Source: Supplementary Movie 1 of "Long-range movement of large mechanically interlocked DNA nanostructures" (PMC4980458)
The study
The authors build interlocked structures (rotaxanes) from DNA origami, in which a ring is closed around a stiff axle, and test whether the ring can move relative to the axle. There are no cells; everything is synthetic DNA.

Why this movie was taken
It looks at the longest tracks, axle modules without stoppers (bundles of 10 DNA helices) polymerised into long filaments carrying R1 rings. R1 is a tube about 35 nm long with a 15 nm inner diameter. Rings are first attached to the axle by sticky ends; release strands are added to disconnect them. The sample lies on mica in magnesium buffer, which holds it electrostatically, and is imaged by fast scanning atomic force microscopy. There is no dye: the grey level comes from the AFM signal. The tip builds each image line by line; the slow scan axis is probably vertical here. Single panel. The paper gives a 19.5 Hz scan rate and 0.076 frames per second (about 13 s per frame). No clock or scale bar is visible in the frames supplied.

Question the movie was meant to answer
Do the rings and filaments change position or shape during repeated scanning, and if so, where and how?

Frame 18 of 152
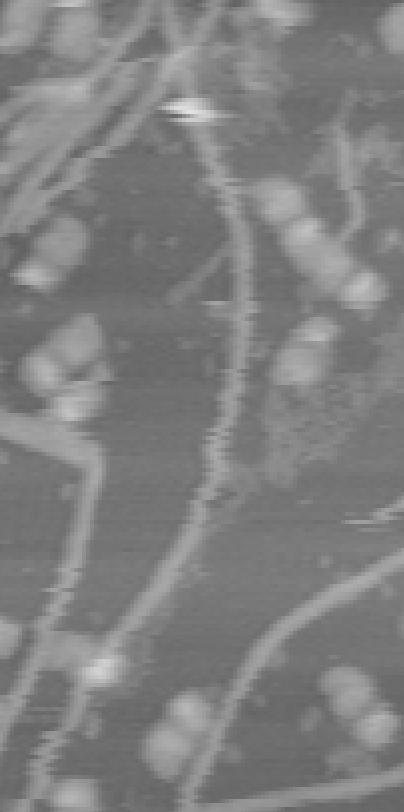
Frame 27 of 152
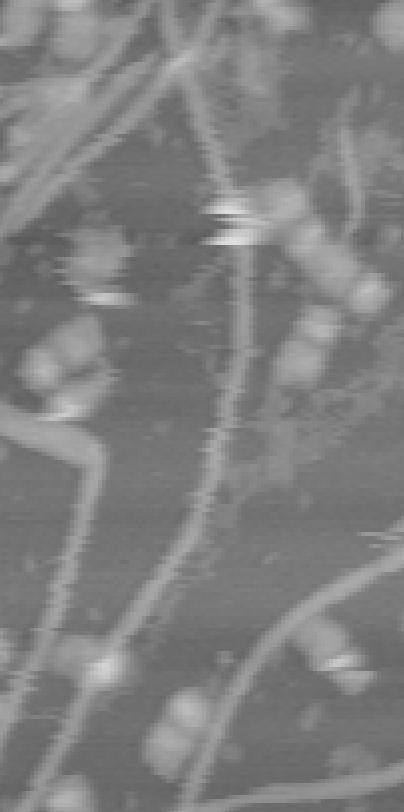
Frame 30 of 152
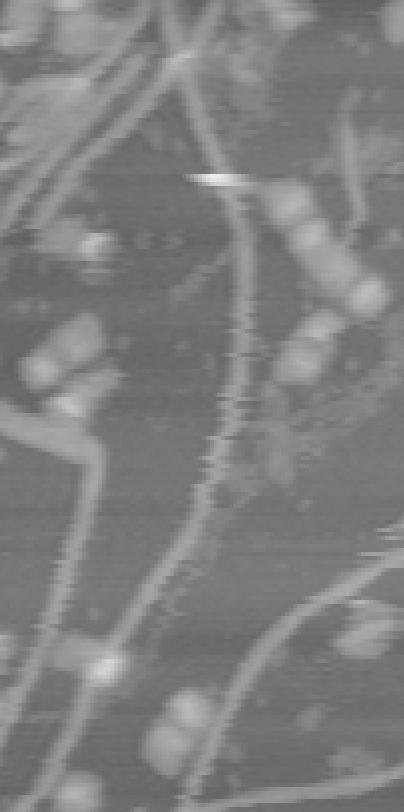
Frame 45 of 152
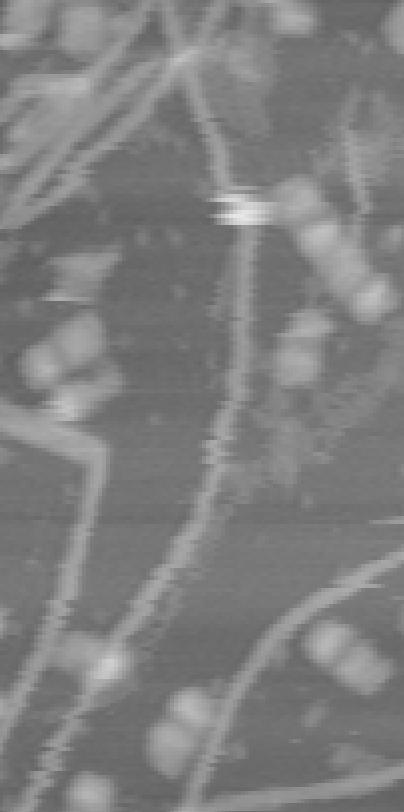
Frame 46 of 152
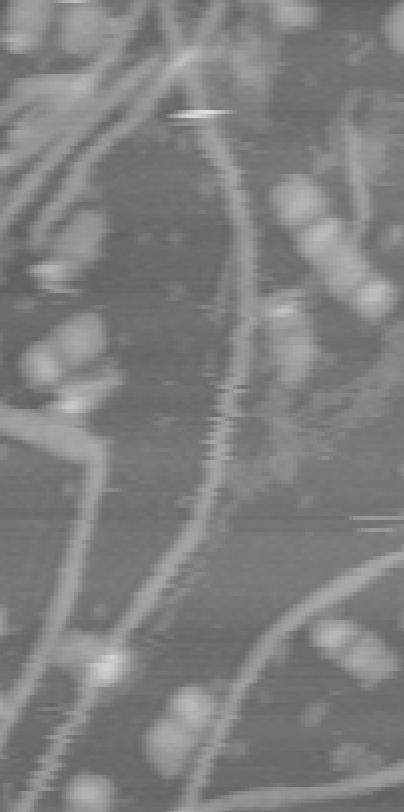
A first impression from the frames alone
Scan-locked shuttling: the AFM tip appears to act as a reversible motor for a ring on a DNA track. Seen: the ring is near the crossing in one scan and farther out in the next; the notes count 99 of 101 measurable steps in phase with the scan. It appears as repeated slices, as expected when a body slips ahead of the tip and is met again, and covers up to about thirteen ring-lengths in one image. Established: slow-scan direction often reverses between successive AFM images. Inference: the tip pushes the ring. This means that displacement here cannot be read as free diffusion, but also that the arrangement could serve as a friction assay for a rotaxane.

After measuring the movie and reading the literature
Scanning tip shuttles a DNA ring along its track
One DNA ring on one DNA filament is swept up and down in step with the microscope's scanning tip, which the paper itself states and plots.

The observation and the interpretation both hold, and both are already in the source paper. The proposed decisive tests (deliberate one-way scanning, pauses, several forces, raw metadata) could not be run; scan direction is taken from the authors' printed marks.

A bright body sits on the central filament. Between frames 14 and 131 it is usually near the upper crossing in even frames and farther down in odd ones. All 105 of 105 measurable steps of at least 10 pixels follow this alternation; 8 steps are smaller and 4 intervals could not be measured. The result does not depend on threshold, though high thresholds lose many frames. Shuffled tracks never come close, and precisely fitted static features shift by at most 0.1 pixel. The largest move is 489 pixels, about 14 ring lengths on a scale inferred from Fig. 5d.

Frames 6 to 8 break the later parity rule, but they agree with the directions printed in Fig. 5d, where the phase is reversed. So the ring follows the direction of scanning and not merely frame number. When several slices appear, the largest is at the leading end in 15 of 18 frames once debris is excluded; my first count of 30 of 32 was too generous.

Some measurements do not fit neatly. Frames 8 to 13 are all printed as scan down. Large shuttling stops there, as the tip-driven account predicts, but two of five steps are upward by 16 and 30 pixels, so this is only a partial one-way control. In frames 97 to 102 the ring stays put although direction reverses, so pushing is intermittent. Threading, force and friction are untested; the friction-assay idea is a proposal.

The paper says the motion was driven by the tip parallel to the slow scanning axis and that thermal diffusion could not be observed. Fig. 5c,d marks direction and plots every frame. Supplementary Fig. 20 gives two more sequences, and Supplementary Fig. 19 explains why aggregated filaments were used. The principle that closely spaced raster lines push objects across the fast axis is known for free nanoparticles (PMC3045926).

Little is left as new. A possible loosening of the axle by ring passage weakened when bright lines were removed and vanished against later non-crossing frames, though only four exist. Apparent preferred stopping places on downward pushes were not tested and are visible in Fig. 5d. The claim covers one ring on one filament, and I score it low because the paper already reports it.

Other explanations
1) Free thermal diffusion: shuffled tracks never reach the observed locking and the authors say diffusion was not observable on mica. Against this rejection: the small upward steps in frames 8-13 are unexplained. Under 0.01 as main cause. 2) Display, drift or scanner hysteresis: precisely fitted static features agree within 0.1 px while the ring moves hundreds. Under 0.01. 3) A free fast ring met at different times in up and down scans: no large shuttling in the printed one-way stretch, the stationary frames 97-102 and the leading-slice bias 15/18 argue against; no single test excludes it. About 0.02. 4) The body rides beside the axle rather than round it: not excluded by the images; about 0.05, and compatible with tip driving.

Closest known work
Nearest: PMC4980458 (opened, the source): same ring, same cause, same plot; nothing material is left as new. PMC3045926 (opened): model in which closely spaced raster lines push rigid nanoparticles perpendicular to the fast-scan direction; same principle, but free particles, no track. PMC7496922 (opened): high-speed AFM tip breaks streptavidin-biotin bonds on DNA origami, lateral forces suspected; dissociation, not sliding.

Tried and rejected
Axle loosening by ring passage: rejected as a claim after the stricter control. Slice order 30/32 narrowed to 15/18 after removing debris zones. Frames 8-13 as a clean one-way control: narrowed, because 2 of 5 steps and the net drift are upward. Independent scan direction from odd/even stretching of static features: shifts too small to be useful. No force or friction estimate attempted.

